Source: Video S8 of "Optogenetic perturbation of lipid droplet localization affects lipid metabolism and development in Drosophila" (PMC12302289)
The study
The authors build a light-controlled system ("Opto-LDs") that links lipid droplets to microtubule motor proteins. Blue light makes CRY2, fused to a droplet-targeting protein, bind CIBN, fused to a motor. They use it in cultured cells and in Drosophila.

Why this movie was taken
It is one of three movies filming microtubules together with lipid droplets under blue light, with no motor construct or with one of two motors. Here COS-7 cells express PLIN2(1–191)-mCherry-CRY2 (lipid droplets), the truncated kinesin KIF5A-EGFP-CIBN (motor) and EMTB-miRFP647nano3 (microtubule marker). Live confocal imaging during about 30 min of blue light; the printed clock is hours:minutes and runs from 00:01 to 00:30. Left panel: merge; right panel: microtubule channel alone, magenta. The caption gives no colour key; from the constructs, red/orange should be droplets (orange or yellow where green overlaps) and green the motor. Neighbouring cells may not express all constructs. Scale bar 10 µm.

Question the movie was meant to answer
During blue light, what happens, if anything, to the position of the lipid droplets and to the microtubule network?

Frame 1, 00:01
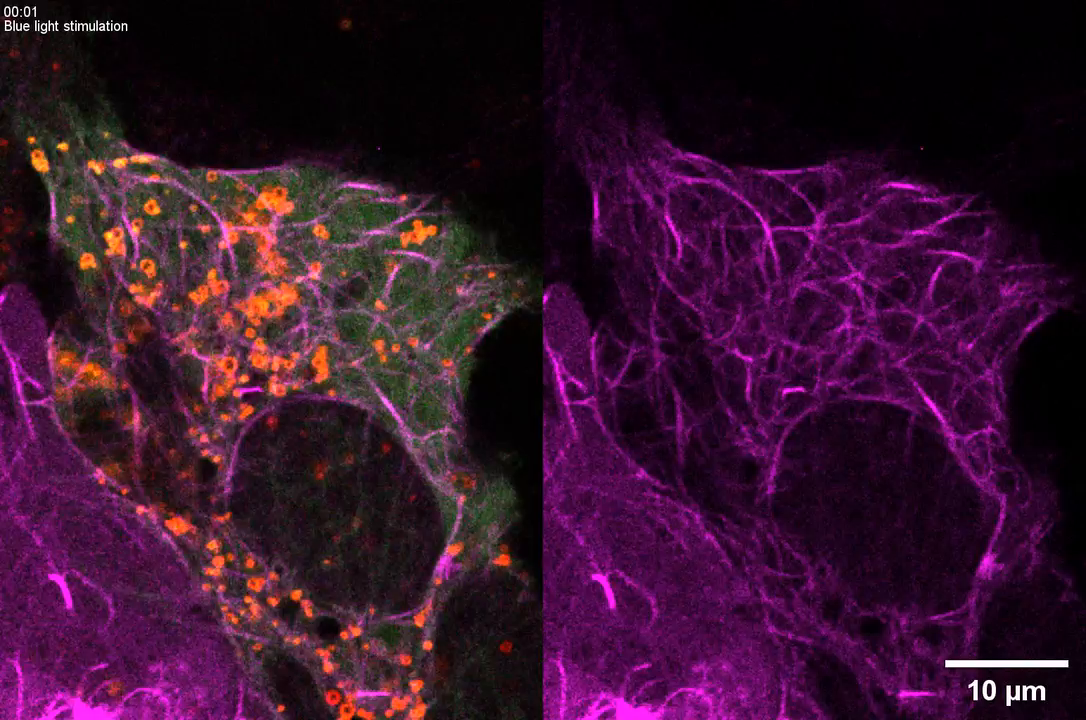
Lipid droplets in this COS-7 cell are fat stores wrapped in a phospholipid monolayer, and the PLIN2 fragment that carries CRY2 coats that surface, so the larger droplets appear as rings around unlabelled cores. Microtubules, marked by EMTB, are the tracks. In cells of this type most plus ends point toward the periphery, and kinesin-1 motors such as KIF5A walk that way. The truncated KIF5A probably lacks its normal cargo-binding and autoinhibitory tail, so blue light supplies the cargo link through CRY2–CIBN binding. The test is whether coupled motors carry droplets outward, and whether their pulling forces also displace or bend the tracks.

At one minute of light, droplets are still mostly interior, crowded in clusters beside the nucleus and strung around it, with a few near the cell edge. KIF5A fills the cytoplasm diffusely and is largely absent from the nucleus, yet its signal already overlaps many droplets. Recruitment has probably begun, since CRY2 binds CIBN within seconds, but no pre-light frame shows this. Microtubules form an extended mesh that reaches the margins, with curved, thicker bundles along the edge and around the nucleus; EMTB expression may promote some bundling. The adjacent cell shows EMTB but little droplet or motor signal, so it may serve as an informal comparison.

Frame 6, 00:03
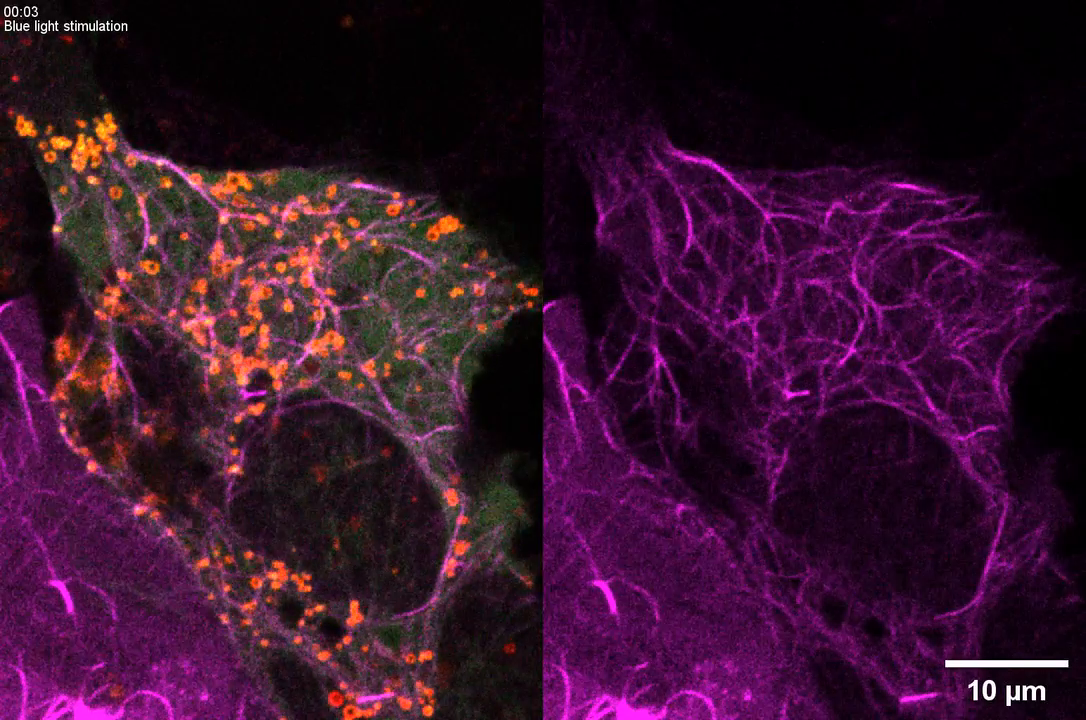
Motor-coupled droplets are now moving outward, and the inner clusters are breaking up. Within two minutes droplets have gathered where the cell narrows into an extension, with a smaller group at the pointed corner on the opposite side. The dense cluster between nucleus and free edge has loosened into single droplets, many lying along microtubules. Droplets in the extension show the strongest KIF5A overlap, as expected if those carrying most motor travel farthest toward plus ends. Kinesin-1 typically covers tens of micrometres in a minute, so individual runs fall between frames. Many droplets still remain around the nucleus, perhaps because they are tangled, carry fewer motors or are held by dynein.

The tracks are shifting too: microtubules between nucleus and edge change course each minute, and several now form arcs and loops. Motors pulling against bulky droplets could bend them, although ordinary microtubule dynamics may contribute. The neighbour's thick bundles barely move, but they may be intrinsically stiffer.

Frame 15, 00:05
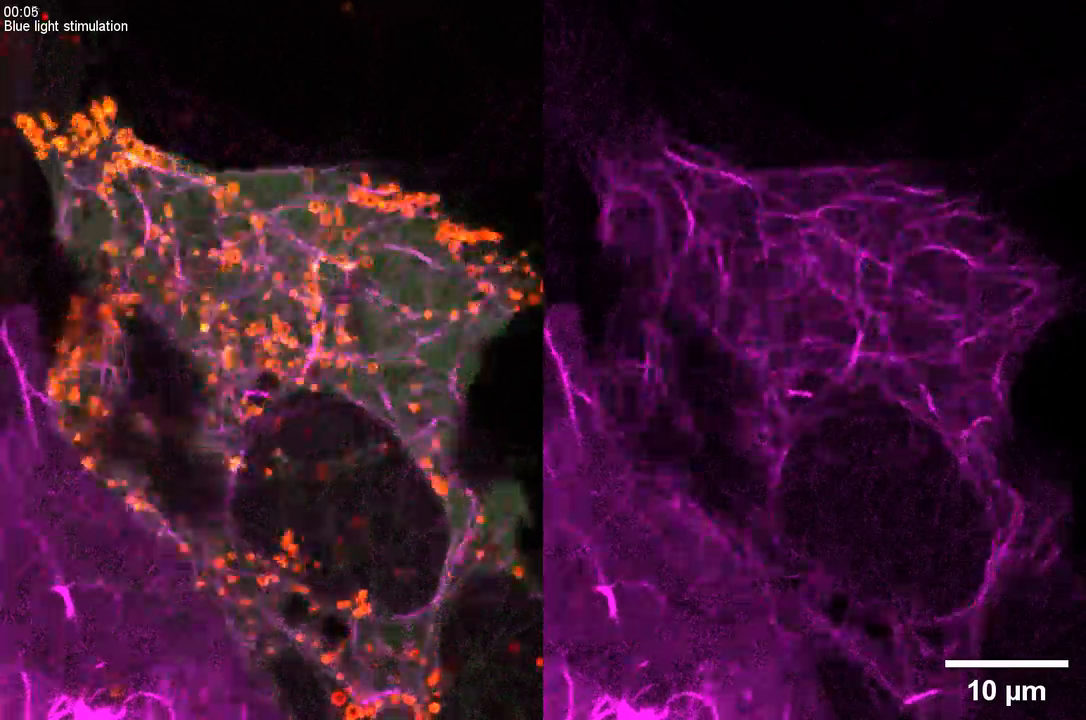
Kinesin-coupled droplets are now piling up at the cell's margins, as expected if they run toward plus ends and stay there while light keeps the motors attached. The cluster in the extension has grown and spread back along the adjoining edge bundle. Near the pointed corner, droplets first lined up on tracks and then packed into two dense rows along the free edge, following peripheral microtubules. The cytoplasm between nucleus and edge has thinned out, but droplets remain there, some strung along a bundle leading away from the nucleus, and others persist on the nucleus's far side. Next to that far group a few droplets now appear within the nuclear outline, probably over or under the nucleus, so not all movement leads to the margin. Delivery is therefore uneven, probably reflecting motor load and local track layout.

The tracks are also changing: that bundle has straightened from a curve, and bundles under the free edge have shifted, while the thick arc near the extension hardly moves. Pulling by droplet-bound motors is a plausible cause. Compression blurs the fine mesh here, so its fading cannot be read as depolymerisation.

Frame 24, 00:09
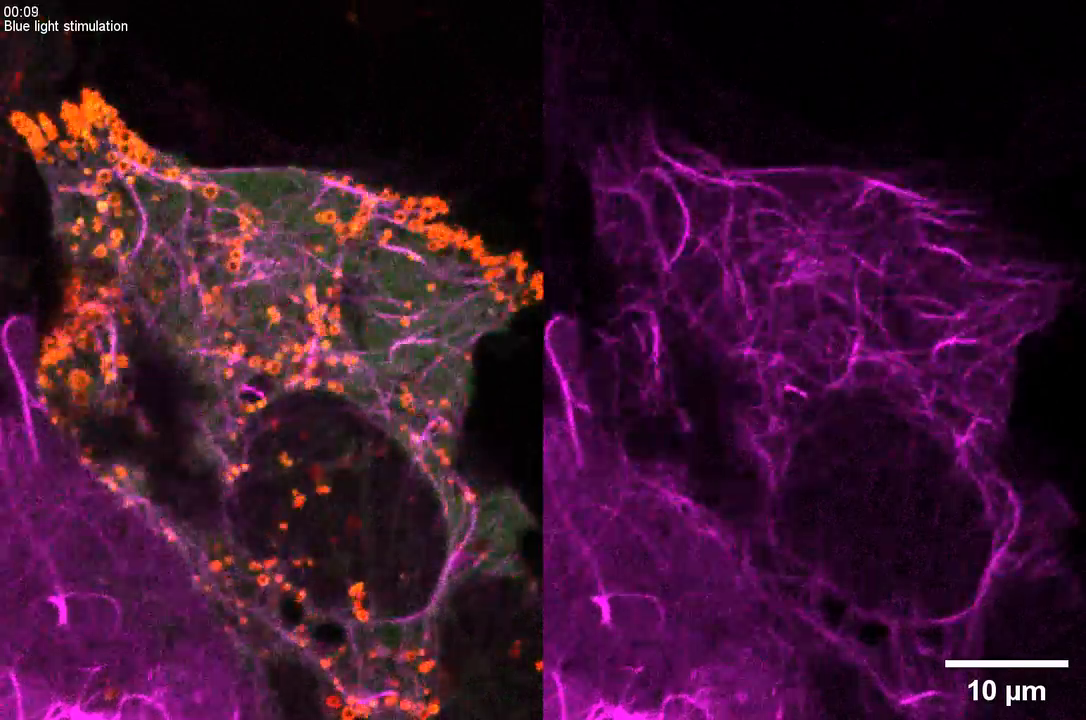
Kinesin-driven delivery continues, but the margin is filling and the interior is losing droplets more gradually. The two rows at the free edge have joined into an almost continuous band reaching the pointed corner, and the extension is more tightly packed. The droplets stay there, as expected if motors hold them near plus ends. A residual population remains above the nucleus, much of it still on the same radial bundle, and droplets beyond the nucleus have hardly cleared. Some may be tethered, poorly loaded with motor or on unfavourably oriented tracks.

The microtubules are being rearranged rather than lost. The broad loop behind the corner has opened into short curved bundles, a fine tangle has appeared midway between nucleus and edge, and a bundle in the droplet-rich side lobe has bent into a hook. Droplets carrying many motors could pull on several microtubules at once, buckling or gathering them, though growth or a focus shift could contribute to the tangle. The arc near the extension and the neighbour's bundles largely keep their shape.

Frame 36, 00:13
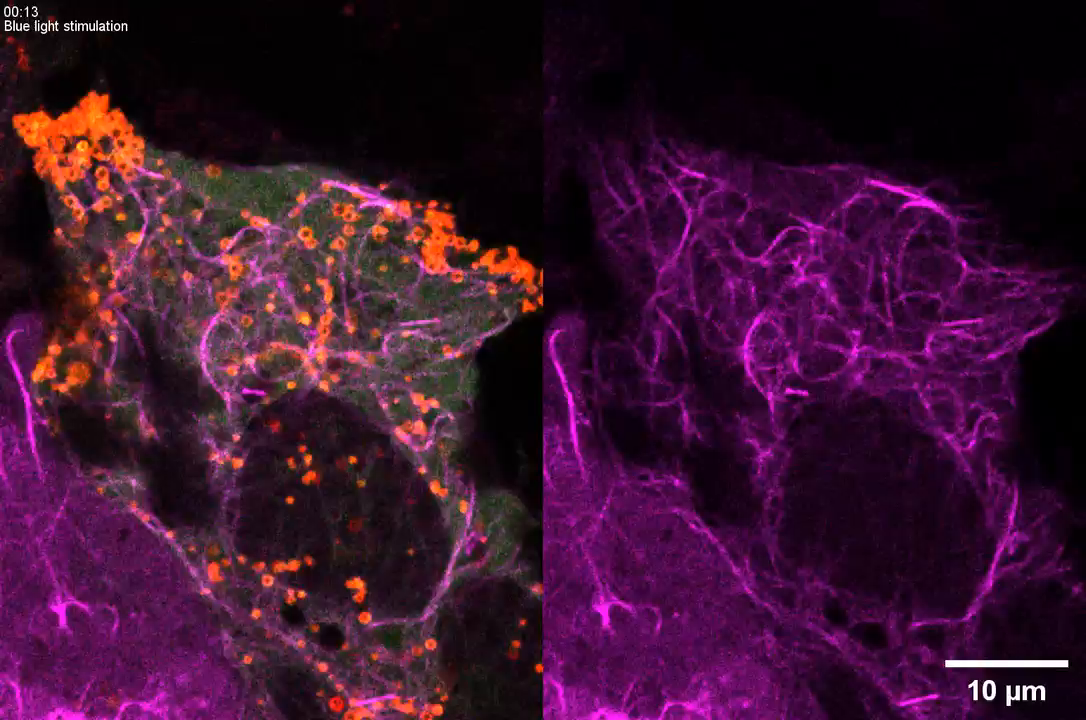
The microtubule network is now deforming more strongly, curling into arcs and loops while kinesin keeps delivering droplets. A bundle beside the top of the nucleus bows into a C by about 00:11 and holds that shape, and by 00:13 rounded loops fill the region between nucleus and free edge. The arc near the extension, stable until now, first kinks and then straightens, and the long bundle along the adjoining edge breaks up or bends inward. Motors on a droplet bound to several tracks could buckle and slide them, as could free KIF5A if it crosslinks microtubules. The neighbour's bundles stay nearly fixed, which argues against a general light effect.

Droplets now fill much of the extension. The upper side lobe loses roughly a third of its droplet signal, but most of that falls in one step at 00:10, when droplet signal dips across the field, so a focus shift is as likely as supply to the extension. Beyond the packed droplets, the dim KIF5A and EMTB signals fade together and leave a dark gap by 00:13, so a thin distal part of the extension has probably retracted or left focus. The free-edge band has regrouped into two clumps. Above the nucleus, remaining droplets gather where bundles converge, perhaps trapped there; those beyond it barely change.

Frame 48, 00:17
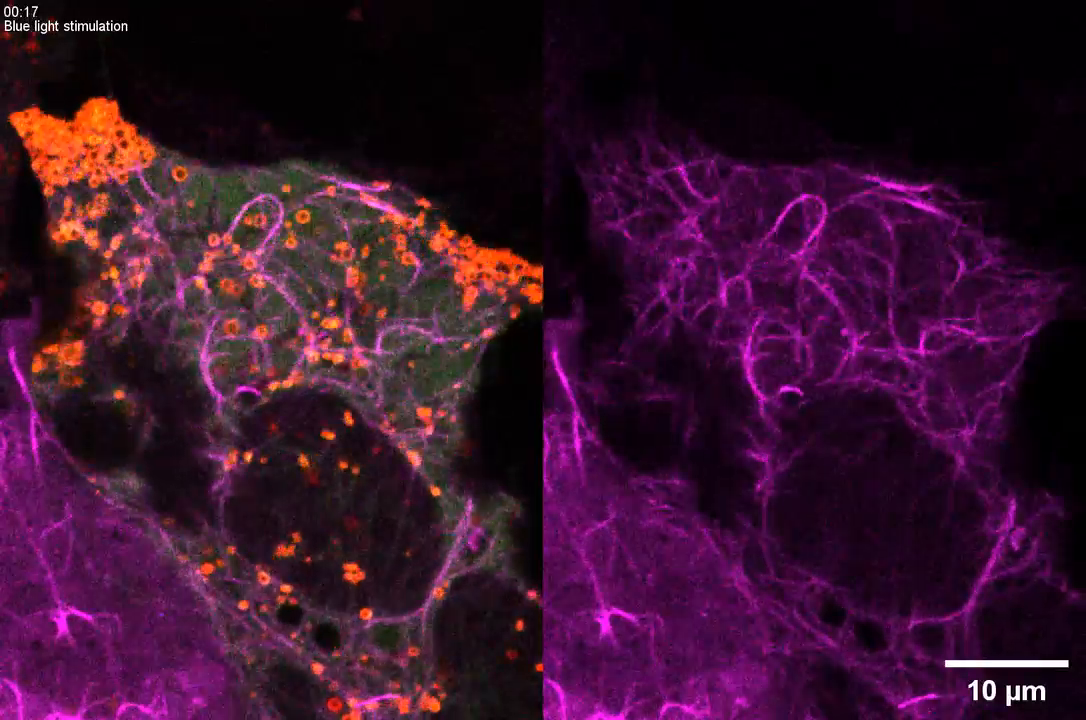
Kinesin's work now shows less as new delivery than as compaction of the droplets and buckling of the tracks. Midway between nucleus and free edge, a shallow microtubule arc rises minute by minute into a tall hairpin, with droplets around its base and inside it. Its tip advances only about 3 µm in four minutes, far slower than kinesin normally walks. That suggests a stiff bundle being compressed or fed lengthwise against anchors and drag, probably by motors on droplets, although polymerisation could add length. Near the opposite margin a bundle bends into a hook, and a short rod above the nucleus, nearly straight from 00:13 to 00:16 after bowing a few minutes earlier, curls again by 00:17. The long bundle below the extension gives way to short, criss-crossing pieces, through breakage, bending or a focus change.

Droplets pack the extension more tightly, and the free-edge clumps merge into a wedge at the corner. Others remain where tracks converge above the nucleus and around its far side, although the far group thins slightly, so trapping remains plausible but is not complete. The neighbour's bundles still hold their shape.

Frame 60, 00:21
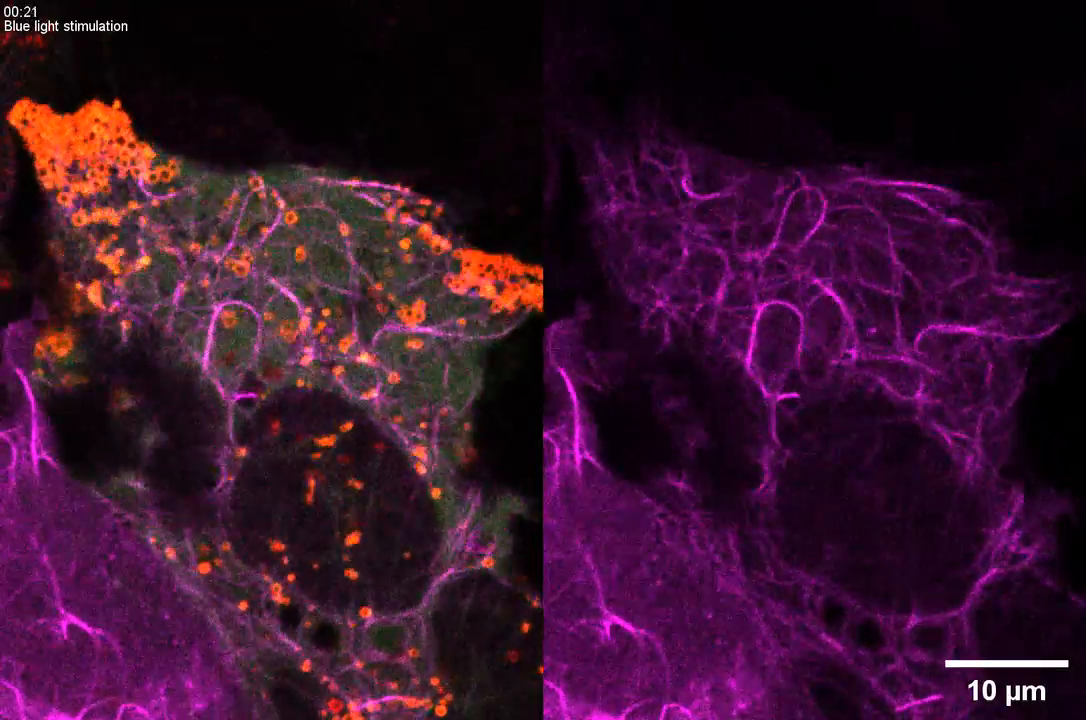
The kinesin-loaded system has largely settled at the margins, while the tracks behind it keep buckling. The wedge at the pointed corner grows denser as the row leading into it thins, and the cluster above the nucleus loosens, so those droplets were delayed rather than permanently trapped. Droplets on the nucleus's far side remain.

Beside the top of the nucleus, the open C-shaped bundle becomes a tall arch within about a minute, then largely keeps its shape. The older hairpin stops advancing by about 00:19 with its tip a little over 1 µm short of the free edge, while a thinner strand runs from the tip to the edge. Crowded microtubules beneath the edge or a stiff cortex may resist it; its tip then narrows. This burst-then-hold pattern fits bundles buckling under motor load until resistance balances it, with droplet-bound or free KIF5A possible sources. On the nucleus's far side, a compact bundle frays at its outer end by 00:21, perhaps as motors slide its microtubules apart, though focus may contribute.

The short rod straightens again by 00:18, so its curl was reversible flexing. The neighbour's main bundles change little.

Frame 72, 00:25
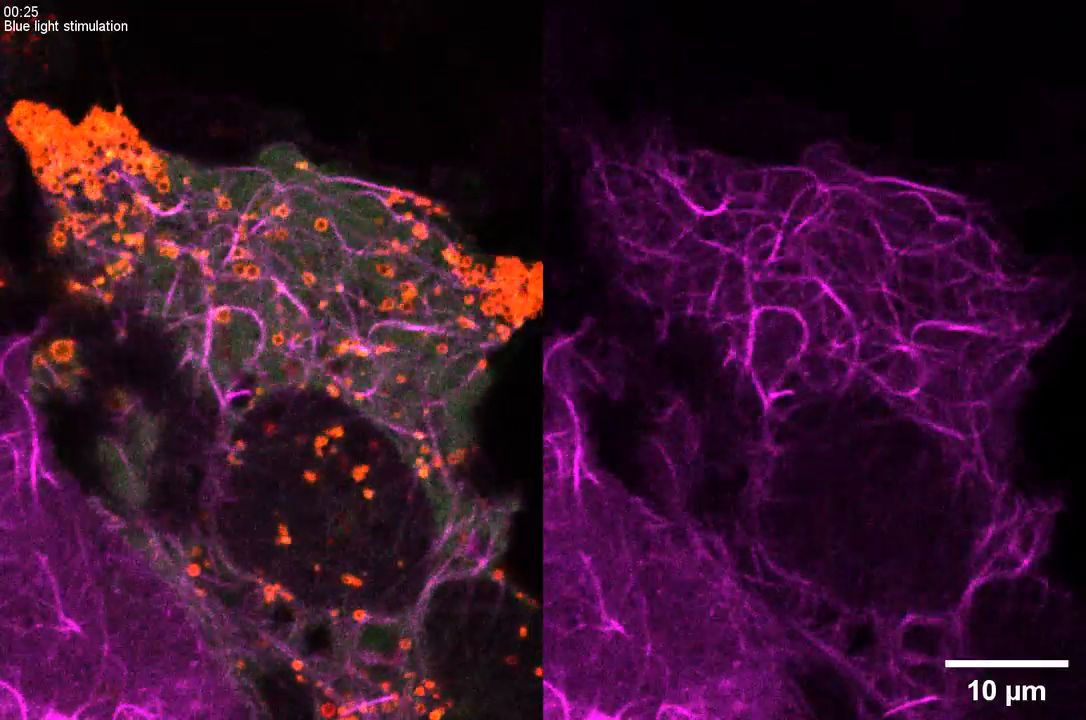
Kinesin still drives slow compaction at the margins, while the buckled tracks begin to give way. At the pointed corner the wedge draws tighter into the tip and leaves a looser trail of droplets behind. The extension stays packed as the droplets below it thin out, whereas small groups within the nuclear outline, probably lying over or under the nucleus, shuffle without leaving.

The hairpin beneath the free edge does not hold: its tip kinks at about 00:22, and by 00:25 its limbs have become crossing, straighter segments. This suggests that its bundle slipped, separated or partly broke under load. The arch beside the nucleus persists, but its far limb bows outward. The frayed bundle on the nucleus's far side splays further into crossing strands. The long bundle toward the corner loses its outer stretch, by bending or leaving focus. A small KIF5A-filled bulge appears at the free edge by 00:24–00:25; pushing by microtubules is possible, but ordinary ruffling or blebbing could explain it.

The neighbour's bundles also begin to change: the long one in its tip shortens and splits at its base, and its star-shaped bundle fades. Some remodelling or focus drift therefore occurs without visible motor-loaded droplets.

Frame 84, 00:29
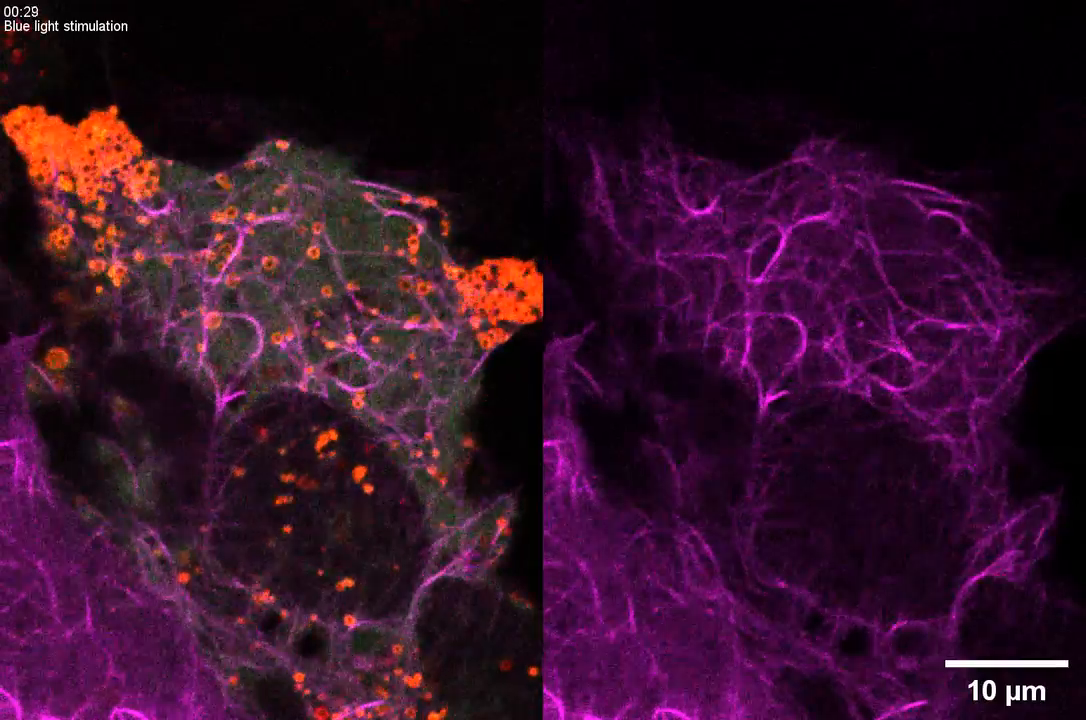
Kinesin-coupled droplets have nearly reached a lasting polarised arrangement, while the tracks keep bending without reaching a stable layout. At the pointed corner the wedge becomes a dense, rounded mass as its inner trail thins, and the extension stays packed. Between these stores mostly single droplets remain, and the groups within the nuclear outline still do not clear.

The segments left by the collapsed hairpin rejoin or realign into one long bundle by 00:26. It curves over by 00:27, then sharpens into an elbow by 00:29, so mechanical load probably persists after most delivery is over. A second bundle hooks beneath the free edge, yet the arch beside the nucleus holds, perhaps because it is well anchored.

The bulge broadens; a microtubule arc follows its margin by 00:27 and a droplet sits at its tip by 00:28–00:29, so tracks can still guide cargo there. The neighbour's bundles now fade and shift too; ordinary remodelling or focus drift may therefore contribute to the late changes.

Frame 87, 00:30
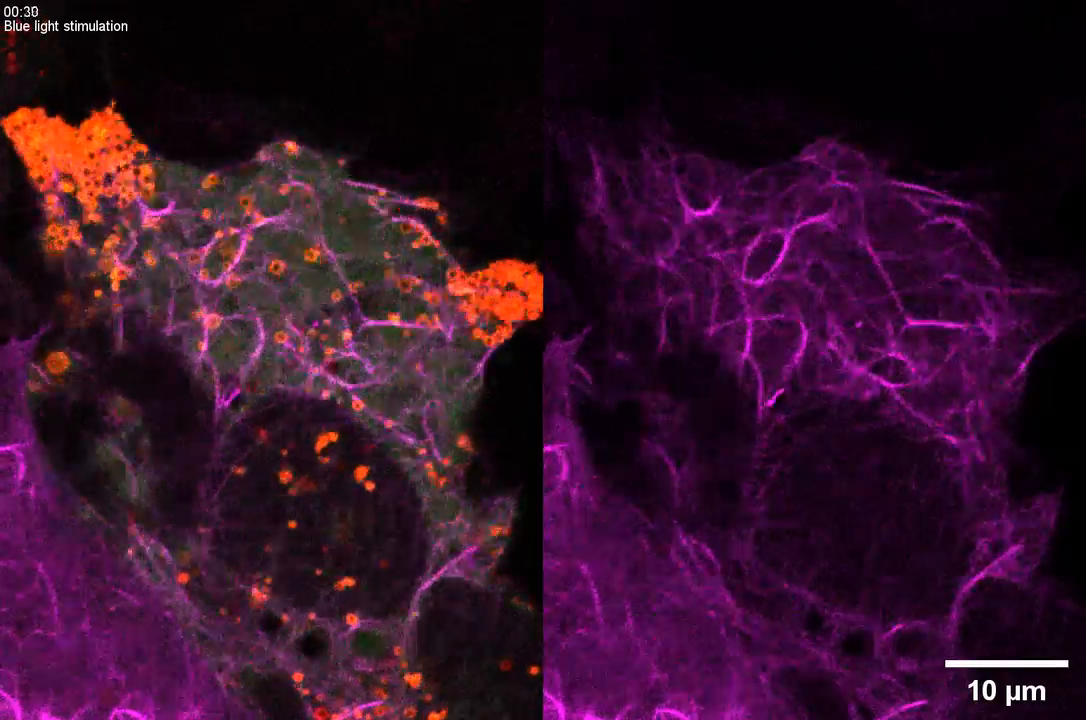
Kinesin keeps the droplets parked at the margins while load still works on the tracks, so at thirty minutes cargo position is nearly steady but microtubule shape is not. The masses in the extension and at the pointed corner hold their places, and the groups within the nuclear outline hardly move.

In the last minute the elbowed bundle becomes part of a clearer, nearly closed loop around one or more droplets, perhaps drawn together by motors on cargo touching both sides. The hook beneath the free edge opens into a shallow arc lined with droplets, so that bend was reversible. The arch beside the nucleus flattens at its crown, so its anchorage is weaker than I suggested.

Overall, droplets shifted from around the nucleus to two peripheral stores, and the network was buckled and rearranged, not visibly lost. Comparison with a cell lacking the motor can test normal remodelling and blue light itself. Separating droplet-bound motors from free KIF5A needs frames before light, or a motor that cannot bind droplets.

